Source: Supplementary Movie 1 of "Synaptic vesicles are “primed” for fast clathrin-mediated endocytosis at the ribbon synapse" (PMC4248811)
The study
The authors use TIRF microscopy, which shows only fluorophores very close to the surface membrane, on retinal bipolar cells dissociated from adult transgenic zebrafish, to ask how clathrin behaves when the synaptic terminal is stimulated.

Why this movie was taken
It shows the raw clathrin signal in the footprint of one terminal from a double transgenic fish. Green is clathrin light chain A-EGFP; red is ribeye-mCherry, which marks the synaptic ribbons (active zones); overlap may look orange or yellow. Single panel, 100 by 100 pixels. A high-potassium solution puffed from a pipette depolarises the cell; a white square in the top left corner marks when it is on (probably 3 s, judging by the related figure). Acquired at 20 Hz with every two frames averaged, so about 0.1 s per frame if no frames were dropped or duplicated in the file; playback is 2x real time. No scale bar or clock is described.

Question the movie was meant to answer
How is clathrin distributed near the surface membrane relative to the ribbons, does it move, and does anything change with depolarisation?

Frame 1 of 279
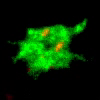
A bipolar cell terminal at rest holds a large store of clathrin beside its plasma membrane, with the high-potassium puff not yet on. In the living retina this terminal releases glutamate continuously, in proportion to graded voltage. Depolarisation opens calcium channels clustered beneath the ribbons, vesicles tethered there fuse, and their membrane must then be retrieved. Clathrin, three heavy and three light chains per triskelion, assembles into cages that help bud vesicles from the membrane, and other work also places it on endosomes inside terminals.

Ribeye-mCherry picks out two strong, elongated sites in the footprint. The upper one is probably two ribbons lying end to end, too close to separate cleanly here; I call it the upper ribbon for short. A few weaker spots may be ribbons lying deeper or only partly within the evanescent field. Clathrin light chain-EGFP extends across nearly the whole footprint and into thin processes at its edge, with brighter patches on a diffuse background. Most patches lie away from the strong ribbons, so clathrin is not confined to active zones, although some signal overlaps them. The patches could be coated pits, clathrin-bearing endosomes or clusters of either; the haze is probably unassembled triskelia and unresolved structures. The dim central gap probably marks membrane lifted off the glass.

The experiment asks whether depolarisation recruits clathrin to the membrane, particularly near ribbons, or whether retrieval draws on clathrin already there. A single frame cannot show whether the patches move.

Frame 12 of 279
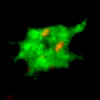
Clathrin is already redistributing in the resting terminal, about a second into the movie and with no puff marker showing, while the active zones stay put. The strong ribeye-mCherry ribbons hold their position, shape and brightness, so the terminal as a whole is not drifting. Around them the clathrin pattern changes: a compact spot at the corner beside the upper ribbon brightens and broadens into a larger patch reaching toward it, even though the footprint as a whole dims by roughly a tenth. The other bright patches fade only about as much as the footprint does, so they have not clearly lost clathrin. Each frame seems to be blended with those just before it, so the grain settling into smoother texture is not biological and fast changes are blurred in time.

Coated pits in other cells last about a minute on average (PMC2731173), so growth of a patch this quick is more likely clathrin-bearing endosomes or clusters moving along the membrane or into the evanescent field. Small local changes in membrane height could also contribute. The dim central gap persists, as expected if membrane there stays off the glass. This resting mobility is the baseline against which any depolarisation response must be judged.

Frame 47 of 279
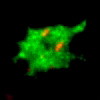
The terminal is still at rest, with no puff marker, and its clathrin keeps rearranging over roughly 3.5 s while the ribbons stay anchored. The broad patch beside the upper ribbon spreads toward it and then breaks into smaller, weaker spots, and the patch below the weak central ribeye spot becomes more diffuse. Meanwhile clathrin brightens at the base of one side process, after a dip, and in a group of spots between the upper ribbon and the large process. Clathrin is therefore leaving some sites and appearing at others, with no clear build-up at either ribbon: signal over them wavers by only about a tenth.

Free triskelia should diffuse too fast to hold patches for seconds, so the patches are probably assembled clathrin, perhaps on mobile endosomes. These frames cannot separate sideways travel from movement toward or away from the membrane. A few thin processes look broken, but their signal is too dim for the gaps to mean much. The slight overall dimming could be bleaching.

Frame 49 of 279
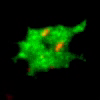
The terminal is still at rest, with no puff marker, and its clathrin does not visibly redistribute over these roughly 0.2 s. The patches beside the upper ribbon, near the weak central ribeye spot and at the base of the side process all keep their places, and clathrin neither gathers at nor leaves either ribbon. The earlier rearrangements therefore build up over about a second or more. That fits assembled clathrin, perhaps on endosomes, moving slowly, but two neighbouring frames are weak evidence, because each seems to carry over signal from the frames before it and would make even brief structures look steady.

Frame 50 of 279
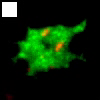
The high-potassium puff has just come on, about 5 s into the movie, but the terminal's clathrin has not yet responded. Clathrin keeps the same patches beside the upper ribbon, near the weak central ribeye spot and at the base of the side process, and neither ribbon gains or loses signal. This is effectively the last resting image, the one to compare later frames against.

Raised external potassium should depolarise the membrane and open the L-type calcium channels that, in other work on bipolar cells, cluster beneath the ribbons. Vesicles docked there can fuse within milliseconds of calcium entry, so release may already be starting, but neither label reports calcium or fusion. The solution may also still be reaching the cell. Retrieval of the added membrane usually takes about a second or longer, so unchanged clathrin after at most 0.1 s says nothing yet for or against recruitment.

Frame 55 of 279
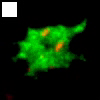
About half a second into the puff, the terminal's clathrin shows at most the first hint of a response to high potassium. At the outer end of the upper ribbon, between it and the edge of the footprint, clathrin creeps up by a tenth or so, only just beyond its resting range; the lower ribbon and the footprint as a whole do not brighten. The spots between the upper ribbon and the large process blur together and the neighbouring patches change shape slightly, no more than at rest. The clathrin next to the weak central ribeye spot stays in place, with only small fluctuations in brightness. The ribbons remain fixed and the central gap persists, so the puff has not noticeably shifted the terminal.

If the solution has reached the cell, vesicles docked at the ribbons have probably already fused, since in other work on bipolar terminals the fastest pool empties within about 20 ms (PMC6031744). Any clathrin response is therefore slower than that fusion, although the frames seem blended over several, which would blunt and delay a sudden rise. Retrieval by clathrin already nearby could also proceed without a large net change in signal.

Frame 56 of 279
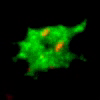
The terminal has reached the end of the puff, as the marker is now gone, and its clathrin has not yet clearly redistributed. The patches near the weak central ribeye spot and at the base of the side process keep their places. Clathrin at the outer end of the upper ribbon is still edging up, but in one frame that is no more than a hint; the lower ribbon is unchanged.

The marker lasted only about six frames, roughly 0.6 s at the assumed rate, so either the puff was shorter than 3 s or each frame spans nearer 0.5 s; the elapsed times in earlier notes, and the inferences about speed drawn from them, are therefore provisional.

As potassium washes away, the membrane should repolarise, calcium channels close and release slow. Retrieval can outlast the stimulus: other work on bipolar terminals finds a fast component of 1–2 s and a slow one of about 20 s, and blocking clathrin's partners impairs the slow one (PMC6031744). Any delayed clathrin recruitment should therefore appear in the frames ahead.

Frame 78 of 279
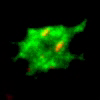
After the puff, clathrin accumulates at and around the upper ribbon, in a terminal where the ribbons themselves stay fixed and equally bright. Over these 22 frames (about 2 s, or nearer 11 s on the slower timing), the rise begins at the ribbon's outer end, against the footprint edge, within a few frames of the puff, then spreads over the whole ribbon and into the patch between it and the large process. By the end clathrin over the ribbon is about 40% above rest, and about 60% at the outer end, where resting fluctuation was about 5–7%. The lower ribbon follows later and less, gaining about 20% from roughly two-thirds of the way through. Ribeye-mCherry does not fade, so bleaching cannot explain either gain.

The timing and size make a delayed response to depolarisation the best reading, and the delay fits a retrieval step after fusion, although neither fusion nor coated-vesicle budding is labelled. It is local: the footprint as a whole barely changes, clathrin thins around the weak central ribeye spot and in the large process, and a patch grows near the lower edge. Existing assemblies, perhaps on endosomes, could be moving in, or new coats assembling. One terminal and one puff cannot exclude a coincidence.

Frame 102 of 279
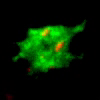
The clathrin gathered at the upper ribbon now outlasts that at the lower one. Over these 24 frames (about 2.4 s, or nearer 12 s on the slower timing), the upper ribbon stays near its peak, about 40% above rest, for half the interval and then slips to nearly 30% above. The lower ribbon returns to its resting level by the end. Clathrin also extends inward from the upper ribbon toward the edge of the central gap, so the accumulation covers the membrane around this active zone and is not confined to the ribbon itself. Ribeye-mCherry stays constant, so these are changes in clathrin. A response that outlasts the puff this long fits slow retrieval, but passing clathrin assemblies could add to it.

Elsewhere clathrin is being lost. The band on the flank of the upper ribbon thins and breaks up, leaving a separate spot near the side of the footprint, and that whole side dims by about a fifth, three times as much as the footprint overall. Clathrin may be moving away from there, or membrane lifting off the glass. Clathrin below the weak central ribeye spot strengthens to a peak, then spreads out, while the patch between the upper ribbon and the large process persists.

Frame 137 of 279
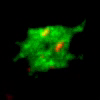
The terminal's active zones now differ. The upper ribbon firms up again within the first few frames and keeps overlapping clathrin about a third above its resting level at the end of this interval (about 3.5 s, or nearer 17 s on the slower timing), while the lower ribbon drifts slightly below rest and stays dominated by ribeye-mCherry. The puff was followed by gains at both, but the lower ribbon's was small and brief and the upper ribbon's is large and sustained.

If clathrin follows release, the upper site may have released more, which is plausible if it really is two ribbons close together. Local exchange with neighbouring assemblies could also prolong the gain: late on, clathrin strengthens along the upper ribbon's outer flank while the long-lived patch between it and the large process weakens. These frames do not show one feeding the other.

Clathrin also thins over the weak central ribeye spot, and a compact patch brightens near the lower edge at the end. General dimming, from bleaching of EGFP or membrane lifting off, makes the local gains more telling than the losses. No footprint-wide recruitment appears.

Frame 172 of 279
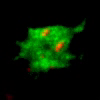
The upper ribbon gives up the clathrin it gathered after the puff and returns close to its resting level in this interval (about 3.5 s, or nearer 17 s on the slower timing). The overlap stays high at first, then falls mainly between about one-third and just past halfway through. Clathrin on that ribbon's outer flank stays bright, so bleaching alone cannot explain the loss, and the lower ribbon changes little. The accumulation therefore lasted about 100 frames after the puff (roughly 10 s, or nearer 50 s) and was temporary. Its end could mark completion of slow retrieval, as coats are shed or coated membrane leaves the evanescent field; assemblies simply moving from the ribbon to its flank fit too, and no marker here separates these.

The compact patch near the lower edge holds for several frames, then disperses within about six. Later a broader patch builds up nearby, below the weak central ribeye spot. A single coated vesicle leaving or uncoating would not easily account for a patch this large, so clustered pits or a clathrin-bearing endosome moving in and out of the evanescent field is more likely. Footprint-wide recruitment is still absent.

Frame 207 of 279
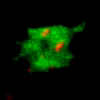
The terminal's clathrin is still shifting between regions long after the puff, with no lasting gain at either ribbon over this interval (about 3.5 s, or nearer 17 s on the slower timing). Clathrin on the upper ribbon's outer flank, bright at the start, weakens into a smoother haze, while the area between the two ribbons fills in by about the middle and stays bright up to the lower ribbon's near end. That ribbon itself remains dominated by ribeye-mCherry, so clathrin can collect beside an active zone without clearly overlapping it.

The central gap widens toward the upper ribbon and stays wider, so it is not a fixed feature. Membrane may be lifting further off the glass, or clathrin assemblies may have left; without a membrane marker these look alike. Late on, two patches brighten on the far side of the gap, and the broad patch below the weak central ribeye spot narrows, then spreads again. Mobile clusters or endosomes still fit best.

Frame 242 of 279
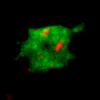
The terminal's active zones again change in opposite directions, long after the puff. Over this interval (about 3.5 s, or nearer 17 s on the slower timing), the upper ribbon regains overlapping clathrin, peaks about two-thirds of the way through, then partly loses it. The lower ribbon loses more than a quarter of its clathrin signal, mostly in the second half, as the clathrin between the two ribbons also thins. The upper ribbon's rise is only about 10–20% and brief, against about 40% and a hundred frames after the puff. It shows that local clathrin traffic can raise this active zone without a stimulus, but it does not match the earlier accumulation in size or duration.

The broad patch below the weak central ribeye spot breaks up early and stays diffuse, and no single patch clearly takes its place. Its clathrin may have dispersed, uncoated or left the evanescent field. Across the gap, a compact spot sharpens, fades and partly returns in place, which suggests small movements toward and away from the membrane, perhaps by an endosome.

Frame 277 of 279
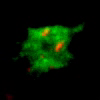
The terminal's clathrin is still trading places as the movie ends, and for the first time since soon after the puff both active zones gain some overlap. Over this interval (about 3.5 s, or nearer 17 s on the slower timing), the lower ribbon recovers steadily, by about 40% from its low point, though it remains below its level before the puff. The upper ribbon dips, then regains clathrin late, mainly at its outer end. Ribeye-mCherry is unchanged, so bleaching of the ribbon label is not the cause. With no new stimulus, a swing this large at the lower ribbon exceeds its gain after the puff, so that smaller gain cannot be credited to depolarisation with confidence.

A patch rebuilds below the weak central ribeye spot, clearest from about two-thirds of the way through, and clathrin brightens slightly between the two ribbons, while the spot across the gap fades a little. The patch's return near its old site suggests a favoured region, perhaps an endosome returning to the evanescent field or renewed assembly.

Overall, this terminal shows abundant, mobile clathrin mostly outside the ribbons, and one sustained accumulation, at the upper ribbon after the puff. That probably reflects recruitment by depolarisation; retrieval itself was not seen directly.

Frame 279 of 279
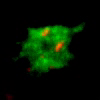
The terminal's clathrin does not visibly redistribute over these last two frames (about 0.2 s, or nearer 1 s on the slower timing). The patch below the weak central ribeye spot and the clathrin between the two ribbons stay in place, and the late overlap at the upper ribbon's outer end largely persists, so that gain was not single-frame noise. Slight filling at the edge of the central gap is no more than flicker.

Steadiness over two frames says little about how the clathrin is held, because neighbouring frames seem to be blended; the patches that last for tens of frames are better evidence for assembled clathrin, on pits or endosomes. The movie ends with clathrin still abundant near the membrane, though dimmer, so the puff has not visibly used up the supply. The rise at the upper ribbon after the puff stood well above the resting traffic, but it is one event in one terminal. Averaging responses aligned to the puff, across many ribbons and cells, with no-puff controls, would show whether it is the rule and how many ribbons take part.

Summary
A bipolar cell terminal releases glutamate at ribbons when depolarisation opens calcium channels, then must retrieve the added vesicle membrane. Clathrin can bud that membrane back, and this terminal keeps a large store of it near its surface. Before the puff (frames 1–49), clathrin patches already changed over a second or more, while the ribbons stayed fixed and clathrin over them wavered by only about a tenth. The marker was on for frames 50–55: 0.6 s at 0.1 s per frame, or about 3 s if each frame spans 0.5 s. Near its end clathrin began to rise at the outer end of the upper ribbon (probably a close pair), then spread over and around it, reaching about 40% above rest by frames 78–90. It stayed high to about frame 150 and was back near rest by 172. The lower ribbon gained about 20% near frame 80 and lost it by 102. Patches kept shifting to the end (28 s or about 140 s) amid dimming, probably bleaching plus some loss of membrane contact. The upper ribbon's rise is probably a delayed, local response to depolarisation.

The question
The movie largely answers it. Clathrin spans most of the footprint in uneven patches, mostly away from the ribbons but with some overlap (frames 1, 50, 279). It moves, before the puff (1–47) and after it (78–277), although sideways travel cannot be separated from movement in and out of the evanescent field. Depolarisation is followed by a delayed accumulation at and around the upper ribbon, too large and long for the resting fluctuation there; the ΔF/F version of this same footprint shows it too, and the authors describe it as transient and absent at some ribbons. I saw no footprint-wide recruitment. Its cause is inferred from timing in one terminal with one puff. Frames seem blended over several, so onset may be slightly earlier than it looks. Neither calcium, fusion nor budding was reported. In other work, disrupting clathrin's interactions impairs the slow phase of retrieval in bipolar terminals (PMC6031744), which this slow accumulation would suit.

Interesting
The ribbons responded unequally, and later gained and lost clathrin out of step (frames 102–242). This could reflect unequal release or local passage of assemblies. The lower ribbon's unstimulated recovery late on (242–277) was larger than its gain after the puff, so I trust the upper ribbon's response more. Imaging a vesicle-fusion reporter with clathrin at each ribbon, over repeated puffs, would test whether clathrin gain follows release.

A clathrin patch below the weak central ribeye spot dispersed by frame 242 and rebuilt by 277. It may mark a favoured endocytic site or a returning endosome. My confidence is moderate for recurrence, low for identity. Dynamin and endosome markers, with alternating TIRF and deeper illumination, could separate them.

The footprint's side farthest from the ribbons dimmed much more than the rest from about frame 80, from about equal to the average to roughly 70% of it by 207, with its edge drawing in slightly; the central gap widened after about frame 190. The ribbons stayed fixed. Membrane could be retracting or lifting off the glass, or clathrin leaving. I have low confidence in any one cause. A membrane dye and no-puff controls would help.

